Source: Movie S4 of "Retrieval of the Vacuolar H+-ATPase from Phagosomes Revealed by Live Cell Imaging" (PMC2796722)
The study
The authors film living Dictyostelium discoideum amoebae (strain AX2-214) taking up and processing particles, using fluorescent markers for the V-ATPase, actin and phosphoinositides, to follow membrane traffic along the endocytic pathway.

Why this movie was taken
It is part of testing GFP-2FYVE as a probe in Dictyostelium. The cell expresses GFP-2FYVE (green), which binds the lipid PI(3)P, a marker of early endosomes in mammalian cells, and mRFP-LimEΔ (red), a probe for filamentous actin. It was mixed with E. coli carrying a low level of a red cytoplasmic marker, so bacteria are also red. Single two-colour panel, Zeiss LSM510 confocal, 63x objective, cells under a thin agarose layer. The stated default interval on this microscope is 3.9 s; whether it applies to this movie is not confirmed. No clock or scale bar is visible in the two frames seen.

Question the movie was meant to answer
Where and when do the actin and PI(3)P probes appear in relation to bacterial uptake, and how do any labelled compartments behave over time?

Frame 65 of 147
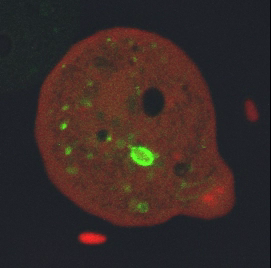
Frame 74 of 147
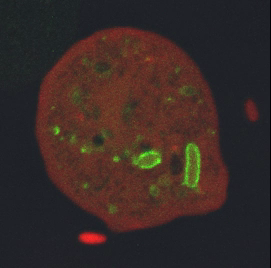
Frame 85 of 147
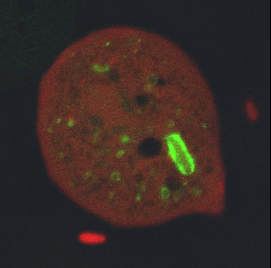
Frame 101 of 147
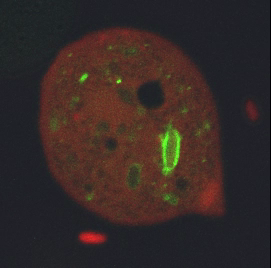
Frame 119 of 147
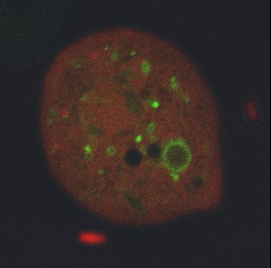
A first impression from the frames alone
Both phagosomes may lose PI(3)P abruptly at the same age, about 56 frames after closure. Seen: the first phagosome still has a clear GFP-2FYVE rim at frames 80-81 and none at 83. A prey-sized oval with only a very weak rim lies nearby by frames 88-92. The second phagosome loses about half its signal at frames 105-106. Using the apparent closures from my notes (frames 25-26 and 49), both drops fall about 56 frames later, roughly 3.6 min if 3.9 s applies. PI(3)P onset was more variable (about 9 and 14 frames after closure). Inference: the first loss, which I attributed to leaving the focal plane, may be the same maturation step, timed from closure rather than from lipid onset. Two phagosomes can match by chance. They also differ, because the oval stays elongated while the second phagosome rounds up.

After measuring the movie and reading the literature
One phagosome fades; the other drops suddenly
In one amoeba, two compartments holding freshly eaten bacteria both lost an early identity lipid roughly three and a half minutes after closing, but only one of the two clearly dropped suddenly (within about eight seconds, while changing shape); the other had been fading for about a minute before it vanished from view, so a shared, precisely timed switch is not shown.

What could not be tested comes first: this is one confocal plane, one cell and two phagosomes, with no marker for fusion or lipid conversion. The other two GFP-2FYVE movies contain no bacterial phagosome followed to loss.

A new Dictyostelium phagosome carries PI(3)P for minutes and loses it as it matures. The first reader proposed that both bacterial phagosomes here lose it abruptly at the same age. The ages hold up. The actin rings close at frames 25-26 and 49. The first rim is gone at 83 and the second drops at 105, 57 and 56 frames later, about 3.6 min at the roughly 3.9 s spacing of Figure 2B.

A demonstrable abrupt drop is found in 1 of 2. The second phagosome eases down by a fifth, then its rim falls from 151 to 85 to 59 in two frames, against a predicted 158 at frame 105. Its integrated signal nearly halves over three frames. Cytoplasm is steady, other vesicles brighten and an outside bacterium stays sharp, so the event is local and real. It coincides with crumpling and later rounding. A weaker rim persists and partly recovers.

The first phagosome fades instead. Its rim falls from a clipped 200 to 81 by frame 82, with a half-time near 15 frames, and its integral from 71k to 20k. About 60% of the clipped signal was lost before it vanished. Movement out of the plane is the likeliest ending, since the outline is smallest on the last frame, but several measurements cut against it. The final fall outpaces the fade, other vesicles stay in focus, the haze at 83 is within chance, and the later oval is dimmer than the fade predicts, 26 against 47. The oval's identity is unproven across several frames without a trace. An extra step in the first phagosome is therefore not excluded.

A shared abrupt step is not supported. A looser match in half-loss age survives in 2 of 2, but clipping makes the first a late limit and two can agree by chance. 'More variable onset' is also unsupported, because the first phagosome was out of view at onset.

The source paper prints the second phagosome's step at 248-252 s and ascribes the shape change to fusion and fission, without comparing ages. Later work shows a partial PI(3)P drop with PI(3,5)P2 arrival and fusion-driven maturation, but also long-lasting PI(3)P on yeast. That remodelling causes the second step is inference. What remains new is small: one measured fade beside one measured step.

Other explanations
1. Same abrupt step in both, timed from closure (about 10%). For: ages 57 and 56; 82-83 fall outpaces the fade; oval dimmer than predicted. Against: P1 already down about 60%; oval missing in 84-87; no shape rearrangement seen in P1; n=2.
2. Closure-timed programme with variable kinetics (about 12%). For: rim curves cross near age 56; half-loss at no later than 52-54 and at 56. Against: clipping makes P1's true half-loss earlier; n=2.
3. P1's loss entirely focus, no lipid loss (about 5%). Against: smooth fade with sharp outline, frames 67-79.
4. P2's step is focus, gain or bleaching (about 3%). Against: cytoplasm, other vesicles and outside bacterium unchanged; rim still resolved.
5. P2's step is dilution by unfolding alone (about 10%). Against: integrated signal also nearly halves in 104-107; rod and sphere have similar estimated surface area (inference).
6. PIKfyve conversion alone makes the step (low, untested here). PMC6382210 reports that PI(3)P removal is not PIKfyve-dependent; PMC10309190 found a partial PI(3)P drop consistent with conversion.

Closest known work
NEAREST: PMC2796722 (source, opened): same cell, P2's step in Fig 2B. Left as new: only the measured contrast between P1's fade and P2's step, 1 phagosome each.
PMC10309190 (passages opened): Dictyostelium yeast phagosomes; PI(3)P first, PI(3,5)P2 minutes later, with a partial drop in 2xFYVE in the example. Differs: yeast, 10 s sampling.
PMC13143211 (passages opened): fusion of PI(3,5)P2 macropinosomes with phagosomes; E. coli phagosomes too small and dynamic to quantify; 2xFYVE on yeast kept at least 50 min, which speaks against a universal 3.6-min loss.
PMC6382210 (passages opened): duration of 2xFYVE on bead phagosomes, PIKfyve-independent, 30 s sampling; values not read off.
PMC8980073 (passages opened): Rab5-to-Rab7 change through fusion, also on phagosomes.
PMC3260314 (abstract only): two waves of phagosomal PI(3)P in C. elegans.

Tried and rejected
First P1 trackers jumped to other vesicles; replaced by backward tracking from 82. First S3 tracker started in the wrong place; redone. P2 segmentations at 111 and after 134 are broken and not used; P2 rim spikes at 110, 111 and 116 come from bright attached patches or a displaced centre. Gain, bleaching and whole-plane focus rejected for P2's step. Haze as proof of focus exit for P1 rejected: within chance. Linking the oval to P1 fails across the gap. Five literature searches, open papers only, found no report of closure-timed abrupt PI(3)P loss on bacterial phagosomes.

